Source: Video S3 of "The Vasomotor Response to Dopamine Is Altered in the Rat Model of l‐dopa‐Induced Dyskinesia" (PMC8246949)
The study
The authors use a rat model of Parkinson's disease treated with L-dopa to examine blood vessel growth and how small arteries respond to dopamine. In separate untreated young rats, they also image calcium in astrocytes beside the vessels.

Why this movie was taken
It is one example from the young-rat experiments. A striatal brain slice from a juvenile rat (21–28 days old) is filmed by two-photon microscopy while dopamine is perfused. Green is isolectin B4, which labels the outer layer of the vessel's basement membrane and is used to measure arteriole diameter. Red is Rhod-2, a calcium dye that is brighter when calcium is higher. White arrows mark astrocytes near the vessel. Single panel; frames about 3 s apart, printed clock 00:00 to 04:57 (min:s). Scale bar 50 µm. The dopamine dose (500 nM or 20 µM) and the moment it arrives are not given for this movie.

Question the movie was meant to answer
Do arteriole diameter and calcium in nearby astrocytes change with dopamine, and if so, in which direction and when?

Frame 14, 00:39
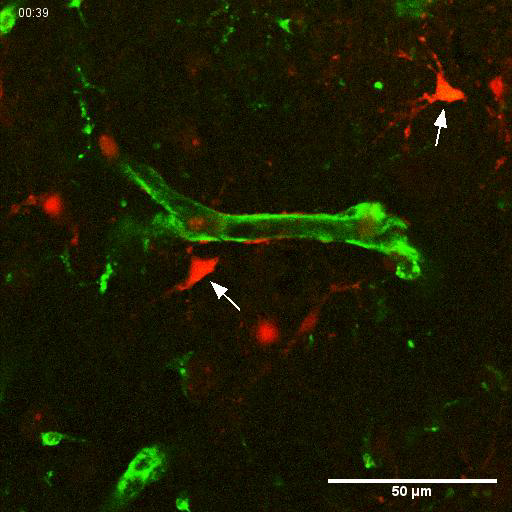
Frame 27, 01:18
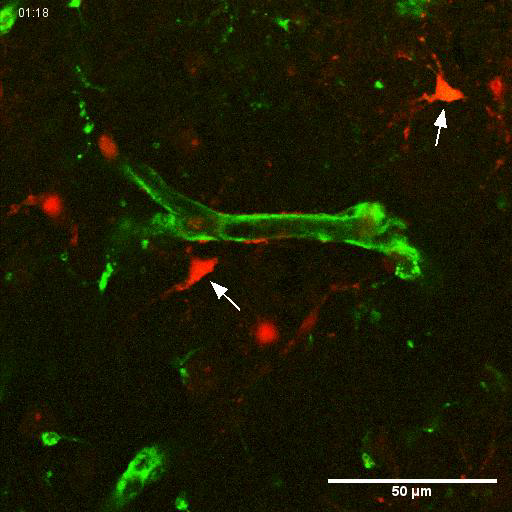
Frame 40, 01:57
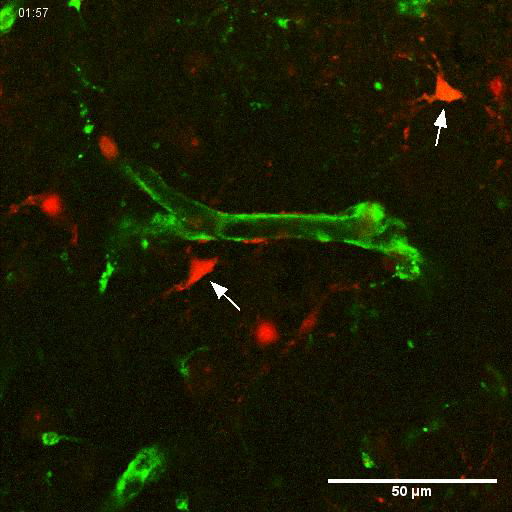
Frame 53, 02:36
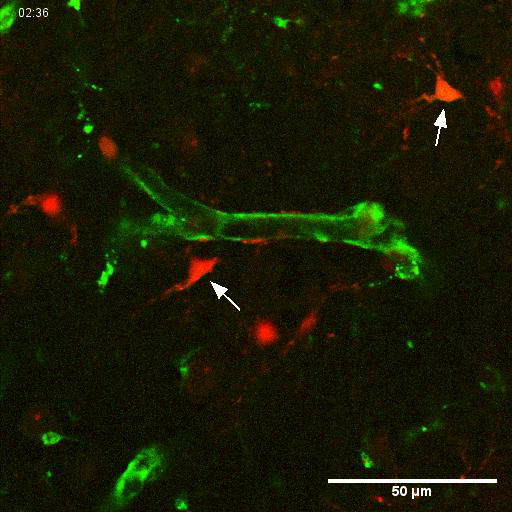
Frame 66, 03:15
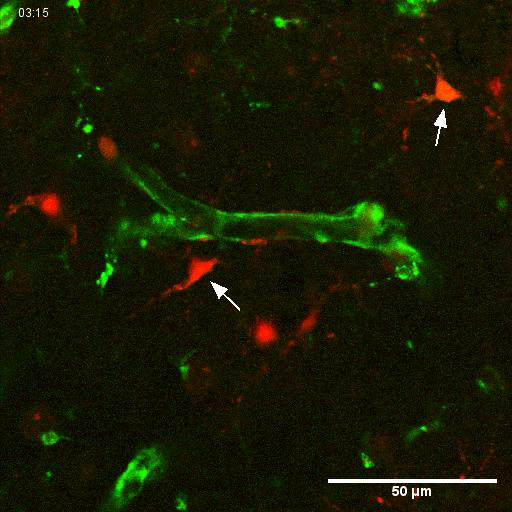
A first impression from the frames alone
A two-step astrocyte calcium rise precedes slow vessel widening by more than a minute. Seen: the nearer astrocyte's Rhod-2 rises abruptly at 00:12-00:15, dips by 00:27 and rises higher by 00:39, while the vessel stays at about 6 µm. The isolectin B4 walls begin to separate only near 01:40 and reach about 7.2 µm (roughly 20% wider) by the end, without constriction. Established: astrocyte calcium can lead to dilation or constriction in other preparations, usually with delays of seconds. Inference: a lag of about 85 s is long for a direct endfoot dilator, so a slowly accumulating mediator, a separate direct action of dopamine on mural cells, or coincidence all remain possible. Dopamine arrival time is unknown.

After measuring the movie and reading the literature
Astrocyte calcium jumps early; vessel widens much later
In this one brain slice, one of two marked astrocytes (star-shaped support cells) shows a real two-step calcium jump about 80 seconds before one nearby small vessel slowly widens by about 18%, but nothing tests a link and the jump may simply be spontaneous.

First, what could not be tested: when dopamine arrived, what a vehicle slice does, and whether blocking astrocyte calcium changes anything. The movie can show order, not cause, and it is one cell and one vessel.

The order is real. The nearer astrocyte's Rhod-2 jumps by 44 grey levels between 00:12 and 00:15 against ordinary jitter of about 2, sags until 00:27 and reaches a higher plateau by 00:39. Its unsaturated rim shows the same two steps. Of 14 red objects only this one steps in that frame, and of two marked astrocytes only this one. The vessel holds 6.1 um until about 96 s, then widens to about 7.2 um, roughly 18%, in all six segments measured and without prior constriction. The lag is about 81 s from the first step, 57 s from the second.

Is the widening real? The focal plane drifts, and under 2 um of shift could widen the visible chord of so small a tube. But drift begins at once while width is flat, the interior-to-wall ratio is constant, and the walls part relative to surrounding tissue. I take it as mostly genuine.

I favour no link between step and widening. The paper's routine, stated for its transmitted-light work, is two minutes of plain solution before dopamine, and its averaged curves move from about 120-150 s. On that schedule the jump is baseline activity. Striatal slices are known to show spontaneous astrocyte calcium transients of up to some 200 s, and slice vessels often respond over minutes, so the lag is not remarkable.

Several measurements go against this. The widening also starts before two minutes on the printed clock, so schedule or clock is uncertain. Two other red objects brighten between 12 and 21 s, so a shared trigger is possible. The near cell's calcium begins falling at about 66-70 s, some 30 s before widening, as the paper's Results would have it. Yet that fall only returns the cell to its starting level, and the far cell fades from the beginning with no turning point, as bleaching or defocus would give.

The paper uses this movie as its example of calcium falling before dilation (Fig. 5A). The before-and-after panels and flat plotted baseline leave out the early transient, and the Abstract says calcium increases where the Results say it decreases. The supplements give no arrival time and list no vehicle group. The companion movie is saturated and cannot repeat the test.

What remains is a caution about one example and a contradictory sign in the Abstract, more than a new mechanism. Timed dopamine arrival and vehicle slices would decide it.

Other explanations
1. Calcium rise causes delayed dilation through a slow mediator (about 10%). For: order; adjacency; slice vessels respond over minutes. Against: one event; calcium is already falling at onset; red strip under the vessel barely rises (159 -> 168, starting before the soma step) and then falls.
2. Paper's reading, a calcium FALL precedes and drives dilation (about 20%). For: near-cell decline begins about 26-30 s before widening, as in Fig. 5B; this goes against my lead reading. Against: it is a return from a transient to the starting value, with no net drop; 1 of 2 marked cells has such a turning point, the far cell only fades with slowing slope (-10.0 to -3.6%/min), as bleaching or defocus would give; whole-field red falls 15%.
3. Shared early trigger, such as dopamine or another perfusion change reaching the slice near 12 s (about 10%). For: near-coincident brightening in two other objects. Against: 11 of 14 red objects show no abrupt rise then.
4. Dilation mechanism by mural cells or loss of tone: compatible with the lead, untested. For: vessel is only about 6 um wide, capillary-sized; the vessel-end cell dims as it widens. Against: that cell is unidentified and moves about 3 px, so dimming may be focus.
5. Focus drift as main source of the widening (about 15%, separate question). For: a 1.9 um shift from an off-axis chord of a 7.2 um tube would suffice; top wall falls 218 -> 75 above background and a vessel nucleus 152 -> 38. Against: fading starts at once while width is flat to 96 s; interior/wall ratio stays 0.21-0.25; walls part relative to nearby landmarks.
6. Codec, flash or saturation artefact for the step (<3%): contradicted by the local cell-shaped change and unsaturated rim.

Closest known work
Nearest: PMC3893197 (opened, passages): spontaneous slow calcium transients in striatal astrocytes and putative neurons in slices, up to about 200 s, TTX-resistant and mGluR5-dependent. Same tissue and time scale; no vessels, no dopamine. Left as new: only that one such transient happened beside a vessel that dilated about 80 s later.
PMC8246949 (opened, source): same movie; dilation and a calcium decrease reported, early rise not.
PMC3410924 (opened, passages): mouse cortical slices, mGluR agonist; notes slow slice kinetics (cited work: constriction maximal at 4 min, dilation peak at 17 min), so an 80 s lag is not unusual.
PMC8294852 (opened, passages): capillary pericytes keep spontaneous calcium signals in slices; calcium falls go with dilation (11% in hypoxia, in vivo, while astrocyte calcium rises). Bears on rival 4.
PMC10106690 (opened, passages): review of fast and delayed astrocyte responses.
PMC8037646 (not opened, abstract opening only): unsynchronised astrocyte oscillations with arteriole changes after spreading depolarisation.

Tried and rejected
Codec or brightness jump (local, cell-shaped; 1 of 14 objects). Saturation making the steps (it only blunts them). Synchronous step in all cells (not found; two weaker near-coincident rises kept as evidence against isolation). Pure focus drift for the widening (disfavoured, not excluded). S4 lag: impossible, marked soma clipped; my half-maximum width also failed on that dim, branched vessel. S1 (same vessel as Fig. 3B) narrows from roughly 75-100 s on the clock; some wall tracks in S1/S2 jumped to wrong edges and were ignored. Whether the printed clock is real time could not be established.

